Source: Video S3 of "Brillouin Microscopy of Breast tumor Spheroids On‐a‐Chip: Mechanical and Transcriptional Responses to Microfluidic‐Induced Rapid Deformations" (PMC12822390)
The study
The authors push spheroids of MCF10.DCIS.com human breast cells (a model of ductal carcinoma in situ) through microfluidic channels and study their mechanics, gene expression and invasion.

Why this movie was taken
It belongs to a test of whether the device can detect altered actomyosin contractility. If it is S3, cells were treated with 10 µg/ml RhoA activator (CN03, which enhances contractility) for 24 h. The spheroid was introduced in a flow of 3 ml/h. The device alternates narrow channels (40 µm wide, 190 µm high, 300 µm long) with wide ones (200 µm); the full device has eight constrictions, of which only the first part is in view. Single top-view brightfield panel, 5X objective, no fluorescent marker. 32 frames, about 6 ms apart; the printed clock runs from 0.00 to 0.19 s. Scale bar 100 µm.

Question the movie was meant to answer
How does a spheroid with altered contractility move and change shape in the constriction channels, and how long does it spend in each?

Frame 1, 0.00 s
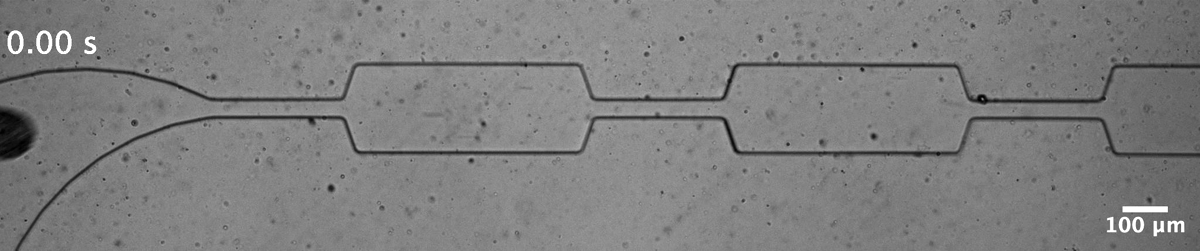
The system is a spheroid of breast carcinoma cells, a small tissue held together by cell-cell adhesions, probably with some matrix, and tensioned by the actomyosin cortex of each cell. RhoA activates ROCK, which raises myosin II activity. If this is the CN03-treated sample, 24 h of RhoA activation should have increased that tension and perhaps stiffened the spheroid; brightfield cannot confirm this.

The experiment asks how such a tissue yields when flow drives it through 40 µm gaps. To pass, cells must deform, slide past one another, or both, while the 200 µm chambers give the tissue room to recoil. The channels are 190 µm high, so the tissue can also bulge along the unseen vertical axis. The whole record lasts 0.19 s, too short for new gene expression and probably for much cytoskeletal remodelling, so it should mainly report mechanical properties already in place, elastic and viscous, plus wall friction.

Now the spheroid is still upstream in the funnel, partly out of view and not squeezed by the walls. Its dense cell mass scatters light and looks dark, hiding individual cells. It is roughly 115 µm across, nearly three times the gap, so substantial deformation lies ahead. The first constriction, enlarged in the close-up, is still empty.

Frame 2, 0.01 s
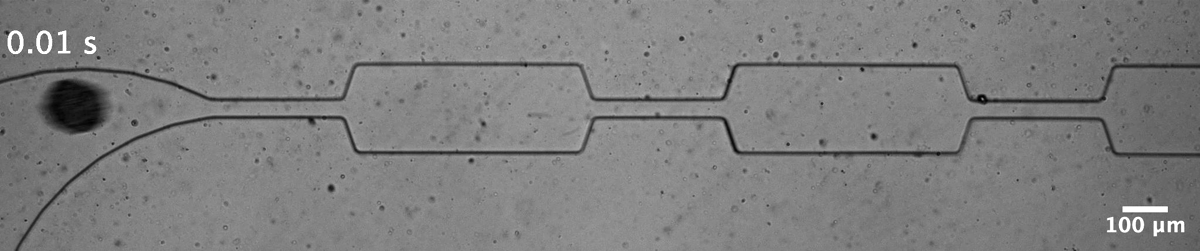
The spheroid is still being carried passively by the fluid, with no clear mechanical response yet. It has come fully into view in the funnel, its leading edge advancing about 160 µm between these frames. That is roughly 26 mm/s if they are 6 ms apart, above the mean fluid speed of about 15-18 mm/s expected at this funnel width at 3 ml/h, but reasonable for a body riding the faster fluid near the midline. This matches drift with the flow and is far too fast for cell crawling.

The cell mass remains cohesive, with no cells visibly shed, and its width across the flow is still about 115-120 µm. It looks longer along the flow, but the soft, streaked edges there point to motion blur, so I would not read this as stretching. A thin fluid gap still separates it from the nearer wall. Only fluid stresses are acting on it, and these are probably balanced by cell-cell adhesion and cortical tension. The accelerating fluid ahead could begin to stretch it before wall contact. Nothing here yet distinguishes altered from normal contractility.

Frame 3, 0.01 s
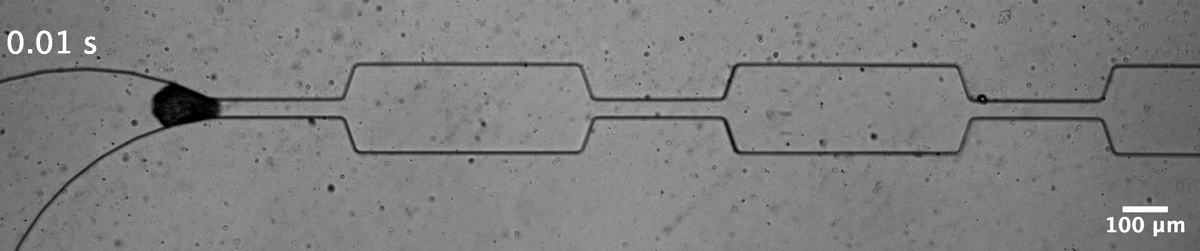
The spheroid has jammed against the converging walls and begun to yield, the first clear tissue deformation. Its leading cells are moulded into a wedge about 40 µm wide that has just entered the first constriction, while the rear remains about 100 µm wide and blunt, pressed against both walls. Its length is now roughly 150 µm. The rear is sharp and the tip only slightly blurred, so most of this stretch is real, unlike the earlier blur.

The spheroid advanced about 250 µm over the interval. Its sharp rear suggests that wall contact has abruptly slowed it, while the softer tip is probably still moving in. It probably obstructs much of the flow, so upstream pressure now pushes it in against cortical tension, cell-cell adhesion and wall friction, though fluid may still pass above or below. Within about 6 ms, cells are probably being squeezed and displaced passively, with some bulging vertically, rather than remodelling actomyosin. No cells visibly detach. How quickly the wide rear follows will reflect stiffness, viscosity and friction together, not contractility alone.

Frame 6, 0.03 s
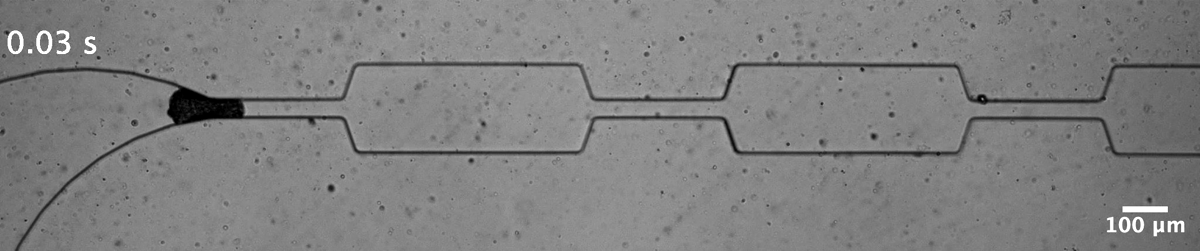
The spheroid is now creeping into the first constriction, with a quick entry giving way to slow yielding. Its leading edge advances about 30 µm in the first 6 ms, then only about 10-12 µm per step (roughly 2 mm/s). The tip gains more than the rear, lengthening the tissue from about 150 to 170 µm while its wide rear narrows from about 98 to 82 µm. This pattern suggests a fast, largely elastic response, then viscous flow as cells deform or slide past one another. Aspirated spheroids show the same two phases, on a timescale of seconds (PMC10045894). Growing wall contact and falling pressure could also slow it.

Specks in the second chamber keep drifting, but slow step by step from about 18 to 8 mm/s. That is still too much flow for the spheroid's displacement alone, so fluid is probably leaking above or below a partial plug, through a gap that is closing as the tissue is pressed in and bulges vertically. The rear margin turns lobed, perhaps where surface cells bulge, but none detach.

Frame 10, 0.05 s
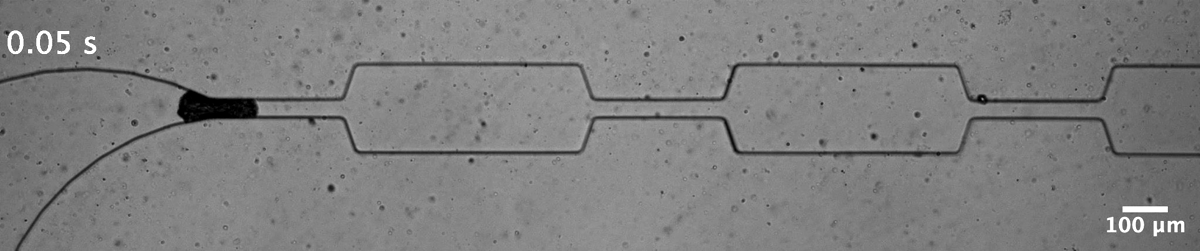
The spheroid has settled into slow, nearly steady creep, consistent with viscous yielding, as cells in its wide rear are forced through the channel mouth. Its tip advances about 31 µm in 24 ms, roughly 1.3 mm/s and about two-thirds of the previous rate. The rear moves nearly as fast, about 22 µm, so the tissue lengthens only slightly, to about 180 µm, while its rear narrows to about 75 µm.

More than 100 µm of tissue now lies inside the constriction, gripped along both sides, and it is close to sealing the channel. Specks drifting along the second chamber, still at about 8 mm/s when this interval began, slow to below 1 mm/s, close to what the plug's own displacement would drive and about 2% of a speck's speed there before the jam. Little fluid can therefore be leaking past, which suggests that the squeezed tissue bulges vertically to fill most of the channel. Most of the pump's output is then probably stored in compliant tubing, so upstream pressure should be rising. That rise could explain why the speed no longer falls clearly although wall contact is growing. The front stays smooth, the rear lobe persists and no cells detach, so adhesions are holding.

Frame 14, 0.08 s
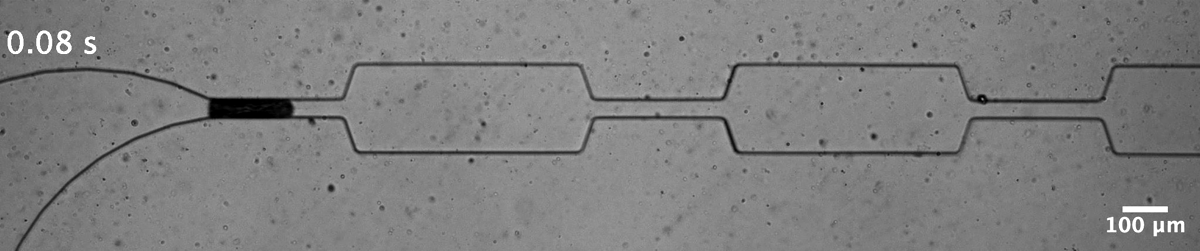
The spheroid has broken through the mouth, completing its entry roughly 70 ms after wall contact. Its tip speeds up from about 1.5 to nearly 7 mm/s, so the steady creep noted earlier was only a lull before acceleration. As the rear narrows from about 70 to 60 µm and then to channel width, less tissue remains to deform, so the resistance falls away. This suggests that squeezing the wide rear, more than wall friction, limited entry, although rising upstream pressure could contribute.

Front and rear advance almost equally in the last step, so the tissue, now about 190 µm long, slides as a cohesive plug. Specks in the chambers ahead speed up with it, from about 0.7 to 2 mm/s, little more than the plug itself should displace, so it still appears nearly to seal the channel. If the original were a sphere that kept its volume, the plug would stand only about 100-125 µm tall in the 190 µm channel and should leak. Either the spheroid was taller than it was wide, or leakage is weaker than this estimate suggests.

The rear lobe flattens and no cells detach. A fine lengthwise texture develops as the tissue draws out and may reflect elongated cells, though motion blur adds to it in the latest view.

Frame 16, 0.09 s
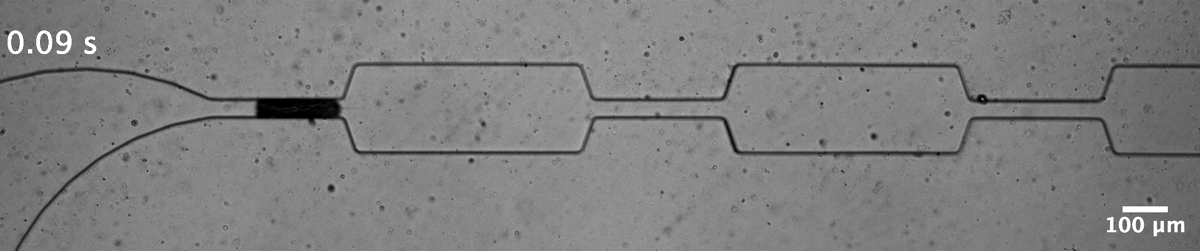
The spheroid now crosses the constriction as a cohesive, already deformed plug, and its tip has just reached the outlet. Front and rear each advance about 50-55 µm per 6 ms, so it slides at roughly 9 mm/s, faster than during entry, while its length holds near 190 µm. With no wide rear left to squeeze, wall friction and fluid drag probably set the remaining resistance, and shape no longer changes measurably. Contact along the whole plug did not stop it, which supports mouth deformation as the main brake.

The same wavy internal pattern travels unchanged with the tissue, so it is real structure, perhaps cells or their borders, and the cells show no sign of changing places. Its lengthwise, streaked look is partly motion blur, so it is weak evidence for how far cells are stretched. The front is rounded, the rear flat, and no cells detach.

A speck near the midline of the second chamber drifts at only about 3-4 mm/s, which the plug's displacement could roughly explain, so the tissue still lets little fluid past.

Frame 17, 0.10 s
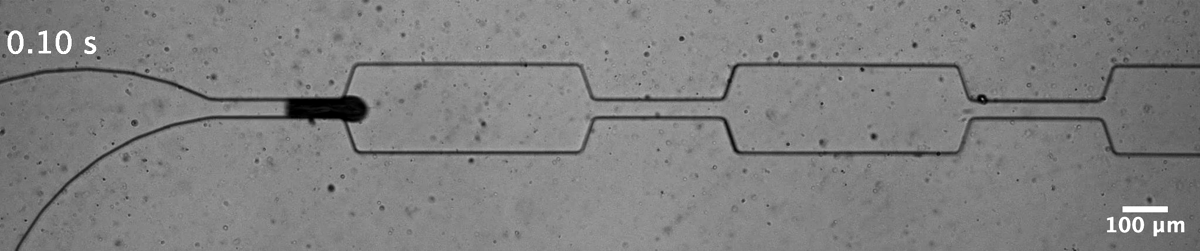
The spheroid has begun to recoil as its leading cells leave the constriction. Its freed front, about 50 µm long, forms a smooth, symmetrical cap about 59 µm wide, while the confined part stays at channel width. This swelling appears within about 6 ms, far too fast for growth or substantial actomyosin remodelling. It suggests that the tissue stored elastic energy while squeezed, probably in cell cortices and cell-cell junctions, despite the viscous-like creep during entry.

The rear advances about 68 µm and the tip about 61 µm, so length falls from roughly 192 to 184 µm, as expected if stretched tissue shortens while it widens. Pushing from behind could also spread the front, and unseen changes in height matter too. The rear moves at about 11 mm/s, slightly faster than before, perhaps because less tissue rubs the walls.

The internal streaks persist in the confined part but are faint in the cap. Cells there may be rounding up, but faster motion blurs this view too much to be sure. No cells visibly detach.

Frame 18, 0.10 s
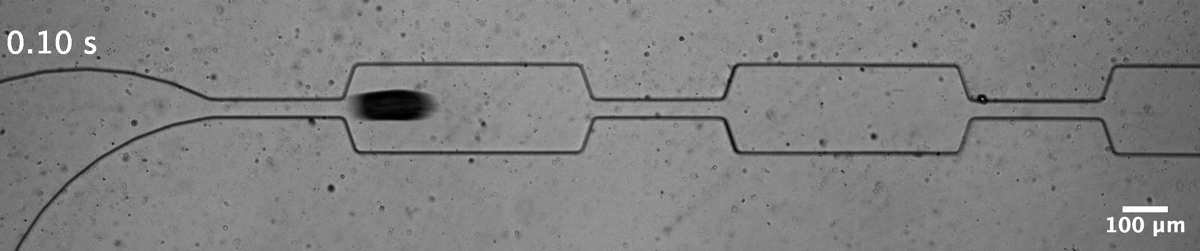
The spheroid has escaped the first constriction and is recoiling along its whole length, because the walls no longer hold its sides. Its middle widens to about 68 µm, up from about 43 µm when confined, while its length falls only modestly, from about 184 to roughly 170 µm. Widening and shortening together support the elastic recoil suggested earlier, with cell cortices and junctions probably pulling the tissue back. The widening outpaces the shortening, so the area seen from above grows by about a fifth. The tissue has therefore probably also lost height, as if a vertical bulge formed in the channel were collapsing. It is still far from its original width of nearly 120 µm, so slower viscous recovery or lasting rearrangement probably remains. The rear, freed last, is narrower than the middle.

The tissue jumps about 150 µm in 6 ms, roughly 25 mm/s. This is close to the mean fluid speed expected in a 200 µm chamber, so wall friction is gone and flow carries it again. Passage took about 90 ms from wall contact, of which about 70 ms was entry. No cells visibly detach or stay behind, so adhesions survived. The streaks now lie along the motion and cannot be read.

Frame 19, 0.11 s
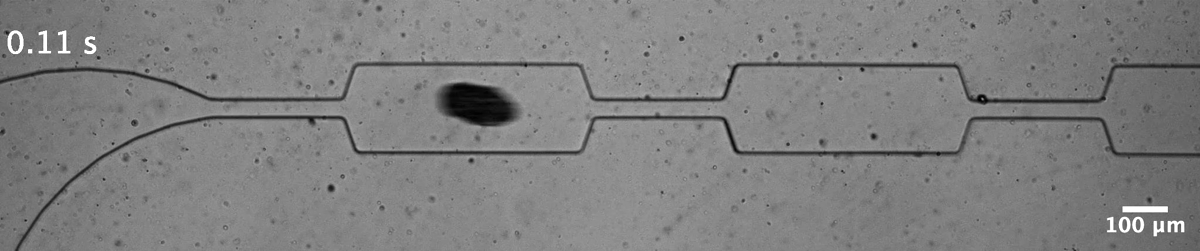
The spheroid keeps recoiling while the chamber flow carries it freely, its thickness across the long axis growing from about 68 to nearly 90 µm in roughly 6 ms. The rear, the narrow end at release, is now blunt and over 70 µm wide, so the cells freed last are catching up. Such speed still points to stored elastic stress in cortices and junctions rather than new myosin activity. Its length along that axis, roughly 170-180 µm, does not clearly shorten, so the area seen from above grows by almost another fifth. Much of this widening has therefore probably come from height lost as a vertical bulge relaxes, which this view cannot show directly.

The tissue has also become asymmetric, its long axis tilting about 15° with one flank indented near the rear. Shear from a slightly off-centre position may be turning it, or its two sides may be relaxing unequally. It moves about 190 µm, roughly 32 mm/s, above the mean flow of about 22 mm/s. A midline speck drifted through this chamber at about 40 mm/s before the jam, so the faster flow near the midline explains this without a surge of released pressure. No cells visibly detach.

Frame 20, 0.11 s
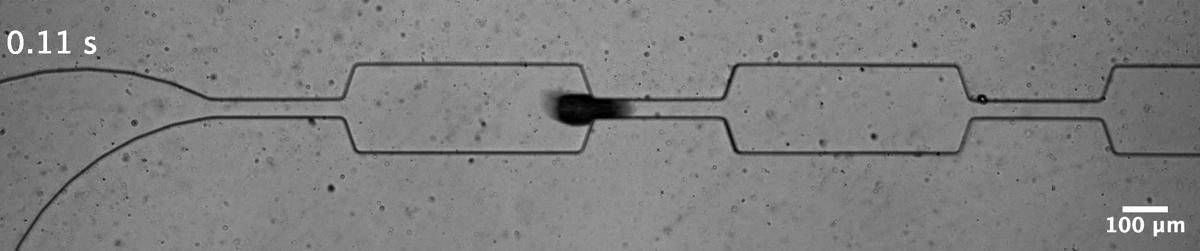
The spheroid is entering the second constriction before it has fully recovered from the first, so its earlier deformation now helps it through. It spent only about 15-20 ms in the chamber and arrives still elongated, its rear about 70 µm wide compared with roughly 100 µm at the first mouth. Its leading cells are already squeezed to channel width, with at least 50 µm of tissue inside. At the first mouth only a short wedge entered before creep began, so less cross-section now needs displacing. Lasting cell rearrangement or slow viscous recovery could explain the retained shape, but the chamber stay is too short to tell them apart.

The tissue travels roughly 240 µm in about 6 ms, averaging 40 mm/s, as fluid accelerates toward the gap; released upstream pressure may add to this. Converging flow and the walls have probably removed its tilt. Both ends are motion-blurred, so stretch and any braking cannot yet be measured. No cells visibly detach.

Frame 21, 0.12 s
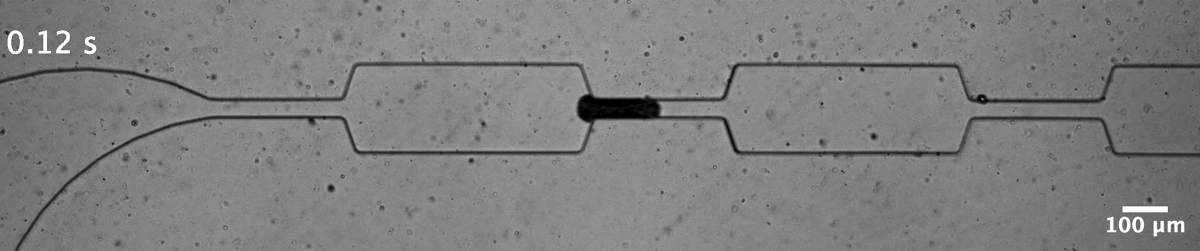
The spheroid is already most of the way into the second constriction, and the walls are now braking it. About 150 µm of tissue lies inside, and only a rounded rear cap roughly 60 µm wide remains outside. Front and rear both advance about 50-75 µm in roughly 6 ms, near 10 mm/s, far slower than the approach at about 40 mm/s; the now sharp outline suggests it is slower still at this instant.

Its length, about 185 µm, matches the fully stretched plug of the first passage. Reaching a similar depth there took tens of milliseconds of creep; here it took roughly 10 ms. That supports the earlier idea that unrecovered elongation eases re-entry, because fewer cells need displacing. Faster arrival, changed upstream pressure or true softening could also contribute.

The rear is symmetrical again, so the tilt and indentation were temporary. Fine lengthwise streaks reappear, perhaps stretched cells or their borders. No cells visibly detach.

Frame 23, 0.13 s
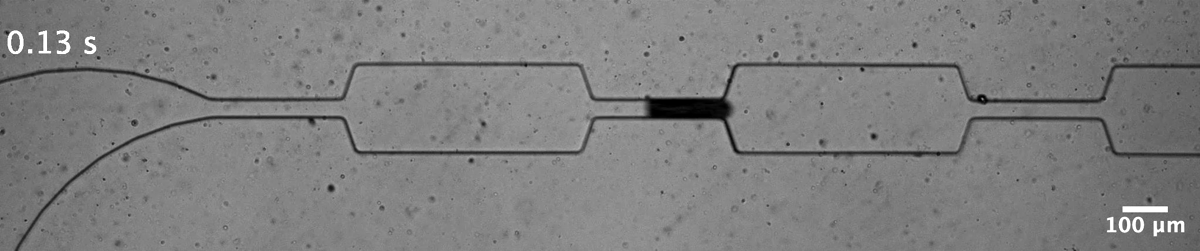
The spheroid has finished entering the second constriction and now slides through it as a cohesive plug, its tip just emerging at the outlet. In the first 6 ms or so it moves about 65 µm, drawing its rear cap into the channel, then about 90 µm in the next 6 ms. This acceleration from roughly 11 to 15 mm/s again follows loss of the wide rear, supporting tissue deformation at the mouth as the main brake.

The plug also slides faster than the roughly 9 mm/s of the first passage, while its length stays near 190 µm. Its tip crossed the channel in about 20-25 ms, versus roughly 75-80 ms before. Retained elongation explains the easier entry, but the faster sliding suggests weaker wall grip, perhaps from softened or rearranged tissue, or higher driving pressure; this view cannot separate them.

The internal pattern resembles the one carried through the first constriction, so many cells have probably kept their relative places through release and re-entry, which argues against wholesale rearrangement. Motion blur is stronger here, so its streaks cannot show whether cells are still stretched. The little tissue beyond the outlet shows no clear recoil yet, and no cells visibly detach.

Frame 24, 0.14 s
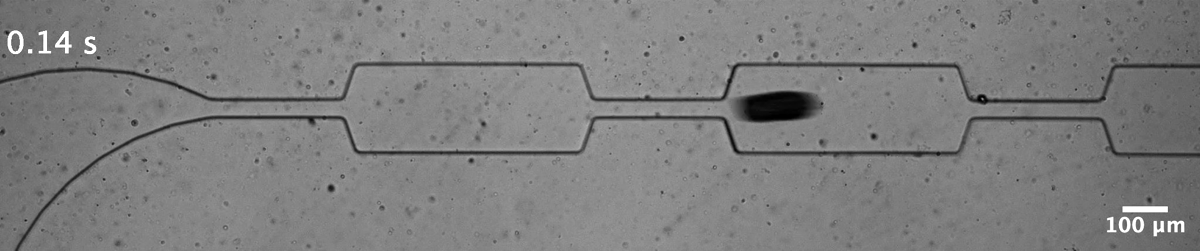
The spheroid has left the second constriction and is recoiling again, so a second squeeze has not removed its early elastic response. Within about 6 ms its middle widens from channel width to about 66 µm, while its length falls from roughly 190 to 175 µm. The area seen from above grows by about a fifth, so the tissue has probably lost height again. These values nearly match the first release, so this first moment gives no sign of progressive loss of recoil. Cortical tension and cell-cell junctions probably drive it, too quickly for much new myosin activity. The rear, freed last, is again narrower, at about 57 µm.

The tissue advances about 200 µm, averaging over 30 mm/s. That is above the expected mean chamber flow of about 22 mm/s but below the roughly 40 mm/s of a midline speck in the first chamber before any jam. It therefore gives no sign of a pressure surge, and does not show whether driving pressure or softening quickened the second slide. Passage took roughly 25-30 ms, versus about 90 ms before. The tissue tilts slightly, and no cells visibly detach.

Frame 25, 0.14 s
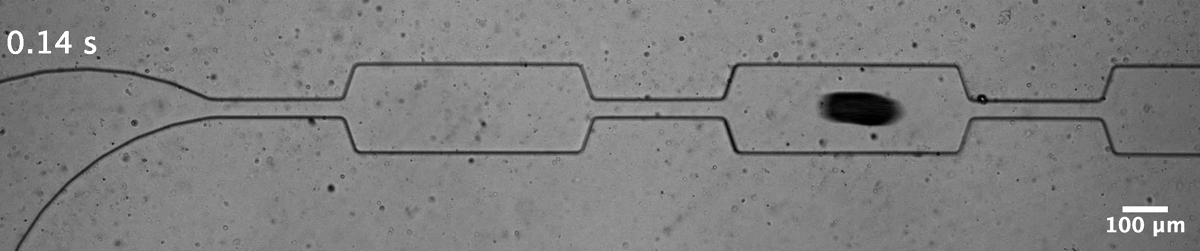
The spheroid is still recoiling as it drifts freely, but it regains less width than it did in the first chamber. Its middle broadens only from about 66 to 75 µm in roughly 6 ms, where the matching step earlier went from about 68 to nearly 90 µm. Its rear fills out only to about 60-63 µm, against over 70 µm before. The area seen from above also grows only about half as much. Cells may have rearranged, or junctions and cortices dissipated stored energy, so that a second squeeze leaves more lasting elongation. Unseen height, or rotation about the long axis, could equally hide some recovery. Early recoil thus looks preserved, while the step after it looks weaker.

Length, roughly 170-180 µm, does not clearly fall. The tissue travels about 185-190 µm, just over 30 mm/s, as in the first chamber. Its slight tilt reverses, probably from flow torque or unequal relaxation of its flanks. No cells visibly detach, so adhesions still hold.

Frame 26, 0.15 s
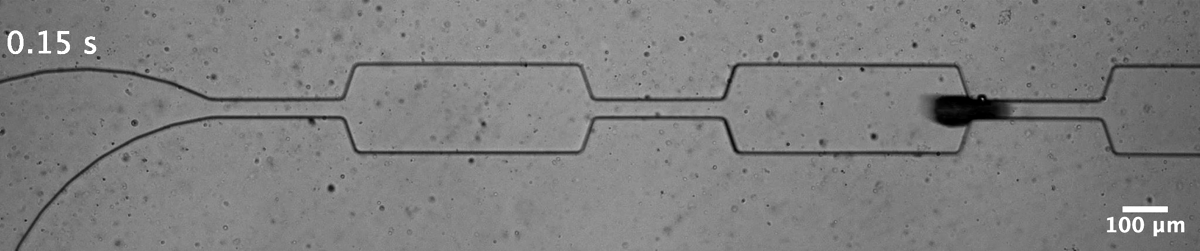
The spheroid is entering the third constriction while still elongated, so it again arrives partly shaped for the gap. Its leading cells are squeezed to channel width, with roughly 80 µm of tissue already inside, while the rear outside is about 65-70 µm wide, little different from the second entry. Any extra loss of width recovery therefore seems modest, and its mechanical effect will show only in how fast this rear follows.

The tissue travels about 240 µm in roughly 6 ms, near 40 mm/s, matching its previous approach and consistent with fluid accelerating toward the gap. The rear leaves a faint trailing smear ending in a much sharper edge, which suggests that it braked abruptly as the walls gripped its front. Its length, roughly 170-180 µm allowing for blur, suggests renewed stretching.

The rear bulges slightly more on one flank, so the two sides are probably being compressed unequally. No cells visibly detach, so adhesions are holding through a third squeeze.

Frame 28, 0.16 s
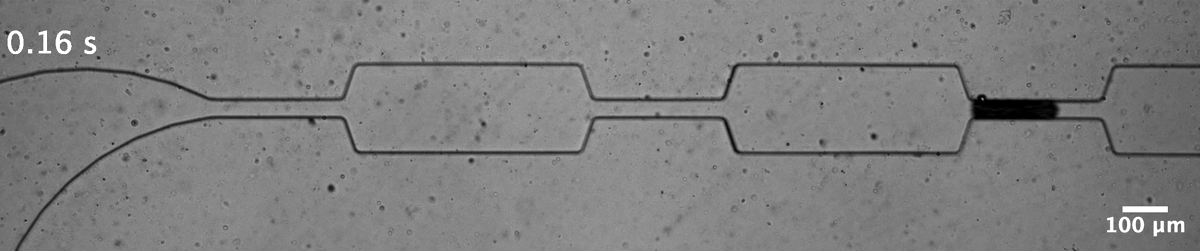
The spheroid has completed its third entry, its wide rear drawn into the constriction within about 12 ms of the previous view. A rounded rear cap, about 65 µm wide, first remained at the mouth and then narrowed to the channel's 40 µm, while the tissue reached roughly 190-195 µm long, as in both earlier passages. Retained elongation probably leaves few cells to displace, so the long creep of the first entry does not recur.

This entry is no faster than the second: rear and tip advance about 45-50 µm in the last 6 ms, near 8 mm/s, against roughly 11 mm/s when the second cap was drawn in. The main mechanical change therefore seems to have come from the first squeeze, with no sign of continued softening, although lower driving pressure or greater wall grip could mask it.

The one-sided rear bulge has evened out. When the tissue nearly stalls at the mouth its texture looks grainy, and it turns streaky only as it slides faster. Much of the streaking is therefore motion blur, and cell shape cannot be read from it. No cells visibly detach.

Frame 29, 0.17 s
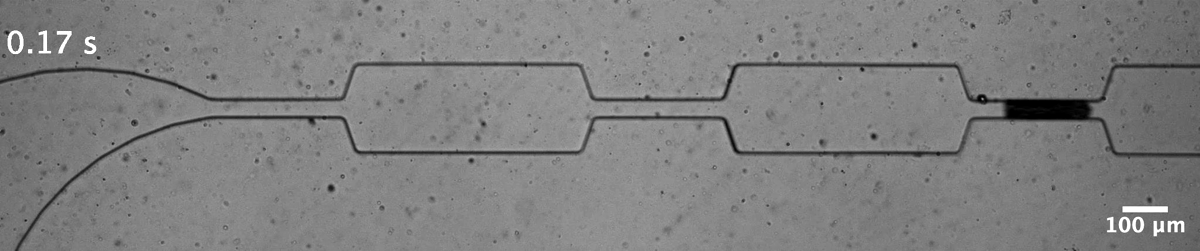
The spheroid now slides through the third constriction as a cohesive plug, speeding up once its wide rear has been squeezed in. Front and rear each advance about 75 µm in roughly 6 ms, near 12 mm/s, up from about 8 mm/s as the rear cap narrowed, while length holds near 195 µm. This third repeat of the pattern again supports deforming tissue at the mouth as the main brake.

The slide is faster than the first passage (about 9 mm/s) but somewhat slower than the second (about 15 mm/s), which was measured slightly later in its slide. Resistance therefore shows no clear further fall with each squeeze, which fits a one-time change from the first entry, although driving pressure could also differ.

The internal pattern keeps its place within the tissue, so cells are probably carried along without obvious rearrangement while confined. The round body at the wall was there before the spheroid first arrived, so it is not a cell shed during this run; none visibly detach.

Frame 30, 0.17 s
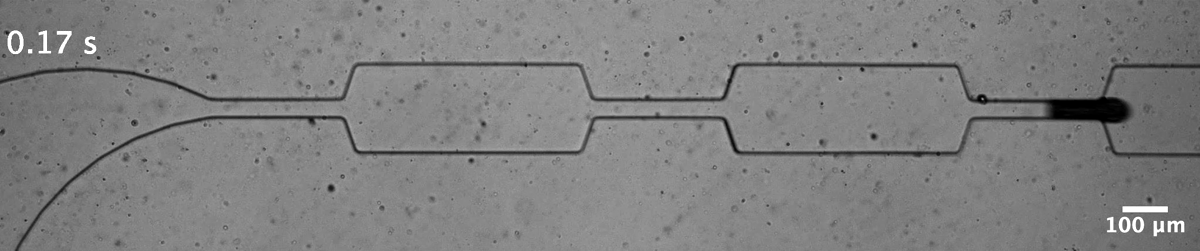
The spheroid has begun recoiling a third time, as its leading cells leave the constriction and the walls stop holding their sides. Within about 6 ms the freed front, some 60 µm long, swells into a smooth, symmetrical cap about 57-59 µm wide, matching the cap of the first exit. Early elastic recoil, probably from cell cortices and junctions, therefore seems largely preserved, so any loss should lie in the slower recovery. Pushing from behind could also spread the cap.

The rear advances about 98 µm and the tip nearly 90 µm, shortening the tissue from roughly 195 to 185 µm as it widens. The rear now moves near 16 mm/s, so this slide resembles the second passage once the same stage is compared. This strengthens the case for one main change at the first squeeze, followed by little further softening.

Streaks continue faintly into the cap, but at this speed they are mostly motion blur and cannot show whether its cells are still elongated. No cells visibly detach.

